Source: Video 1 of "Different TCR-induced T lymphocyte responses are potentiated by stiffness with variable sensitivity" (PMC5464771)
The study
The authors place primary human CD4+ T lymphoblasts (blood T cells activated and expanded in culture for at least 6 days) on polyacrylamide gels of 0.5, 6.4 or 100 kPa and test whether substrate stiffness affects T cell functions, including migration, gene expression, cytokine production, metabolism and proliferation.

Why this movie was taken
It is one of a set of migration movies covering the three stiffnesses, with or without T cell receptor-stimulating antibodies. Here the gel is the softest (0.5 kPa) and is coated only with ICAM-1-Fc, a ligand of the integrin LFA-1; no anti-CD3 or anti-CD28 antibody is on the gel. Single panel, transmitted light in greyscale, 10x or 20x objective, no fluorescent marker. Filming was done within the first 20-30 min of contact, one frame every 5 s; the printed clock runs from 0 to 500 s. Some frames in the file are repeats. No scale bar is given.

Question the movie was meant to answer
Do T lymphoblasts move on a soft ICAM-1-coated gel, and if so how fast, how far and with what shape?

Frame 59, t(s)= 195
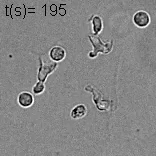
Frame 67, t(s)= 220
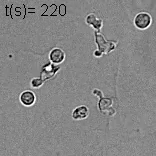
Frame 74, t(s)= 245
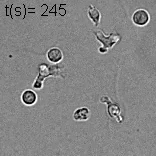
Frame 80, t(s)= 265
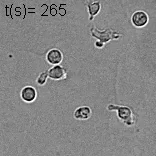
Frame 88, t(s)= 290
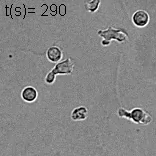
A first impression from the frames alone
A crawler stays beside one unspread cell and travels roughly half a turn around it. Seen: the lower cell first meets the round cell from one side. Its body then passes beneath it, along its flank and to the far side by 500 s, rarely more than about one and a half round-cell diameters away. The front touches or nearly touches it repeatedly (about 185-195, 215-245, 265-290, 340-345, 410-415, 455 and 485-490 s), lets go, and rebuilds further round. The notes treat these as separate encounters; together they look like circling. Known: activated T cells can carry both LFA-1 and ICAM-1, so a neighbour can be a second adhesive surface. Inference: weak, repeated cell-cell adhesion may bend the path on a soft gel. A persistent crawler passing an obstacle, with random front choice, is the main alternative.

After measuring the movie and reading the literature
A crawling T cell lingers around a neighbour
On a soft ICAM-1 gel, one crawling T cell stayed next to a round, unspread cell for over five minutes and moved about 140 degrees around it, but the film cannot show whether it was sticking to that cell or merely turning as it squeezed past.

Human CD4+ T lymphoblasts crawl on ICAM-1 with a broad front and a knob-like rear. In Video 1 one such cell, on a 0.5 kPa gel, reaches a round, unspread neighbour at about 185 s and is still beside it when filming stops at 500 s.

What cannot be tested comes first: no bead control, ICAM-1 block or large sample of encounters is available. The cause is therefore open.

The observation holds for this one pair. After removal of repeated frames, the crawler's bearing from the neighbour changes by 140-147 degrees, about 0.4 of a turn. Its median distance is about 1.5 round-cell diameters and never exceeds about 2. It first moves partly toward the neighbour, then mostly along its edge. By eye the front approaches the neighbour's halo about seven times and withdraws; the halo hides whether membranes touch.

Deflection along an obstacle is my preferred reading at about 50%, and the one test available did not favour its simplest form. In simulations of a persistent walker and a non-sticky disc, about 3-37% of runs at this speed stay as close throughout, so long dwell needs no glue. But staying and sweeping this far together occurs in only 0-2%, or up to 6% at a higher speed. Adding a central attraction raised dwell and hardly changed that figure, so the sweep is not evidence for attraction either. Edge-following adhesion was not simulated.

Other measurements divide. The neighbour was not measurably tugged, its mean step toward the crawler being 0.065 +/- 0.105 px; brief or weak pulls are not excluded. The crawler was slow before contact as well. Yet it was slower than other crawlers in the same movie, though like those in Video 2, which leaves room for an effect of neighbours.

Of five encounters examined closely in Videos 1-3, two of five swept at least 135 degrees. The second, in Video 2 on the 6.4 kPa gel, involves a drifting round cell and a crawler confined by another cell. In three of five the crawler passed or left. The behaviour is not obligatory, and one similar path lies outside the softest gel. Videos 4-6 were only scanned by eye.

The paper reports pooled speed, distance and arrest; the passages searched and the three figures on this experiment do not treat such encounters. Adhesion between activated T cells through LFA-1 and ICAM-1 is known (PMC6143661). What remains is a description of one path, with mechanism untested: modest news.

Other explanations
1. Weak, repeated cell-cell adhesion (LFA-1 to ICAM-1 on the neighbour, or another pair) bends the path: about 25%. For: about seven front approaches, tangential motion afterwards, 2 of 5 encounters with a large sweep, slowness relative to other crawlers in this movie, and known LFA-1/ICAM-1 adhesion between activated T cells. Against: no tug detected, no arrest, every contact released. A central pull in the simulation raised staying from 0.32 to 1.00 but the joint stay-and-sweep only from 0.9% to at most 1.6%, falling to 0 at the strongest pull. Edge-following adhesion itself was not simulated.
2. A local cue that is not adhesive (secreted chemokine, gel deformation by the round cell): about 10%. Untested. One similar path on 6.4 kPa argues mildly against a cause special to the softest gel.
3. Shared drift or flow: about 2% for this event. A moves only about 1-3 px net in each window while the crawler moves 41 px. Drift does matter in the Video 2 case.
4. Segmentation error: about 3% that the angle is badly wrong; the path itself is plain by eye.
The remaining 10% is left to causes not considered.

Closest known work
Nearest opened: PMC6143661 (opened). Activated mouse CD8+ T cells cluster through LFA-1/ICAM-1 on each other; it calls this a hallmark of T cell activation. Same: the proposed molecular pair between T cells. Different: stable clusters in tumours and culture, no tracking of one crawler round another, no soft gel. What is left as new is only the descriptive path of one crawler round an unspread cell without arrest, not a mechanism.
Not opened, listings only: PMC10886500, review of ICAMs and homotypic leukocyte adhesion; PMC3150345, a computational model of amoeboid navigation among obstacles with a chemical signal; PMC3810259, a model of non-contact leukocyte interactions, relevant to rival 2.
Seven searches showed no paper on a T lymphoblast travelling round an unspread T cell on an ICAM-1 gel; they cover titles and abstracts of open papers only.

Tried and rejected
The first round-cell tracker (analytic ring template) lost its targets and gave false contact gaps; it was replaced by a rotationally averaged template. The contact gap from masks was dropped because halos merge. The disc simulation is a guide only: joint stay-and-sweep is rare with or without central attraction, so it does not separate the explanations, and no run reproduced the large sweep often, so it lacks a positive control. The first automatic track of the small Video 2 crawler failed after 7 frames and was redone with a local window; its angles are approximate and its outlines were not checked visually. Random placement of real tracks was not done, because uninterrupted tracks were too few and short.

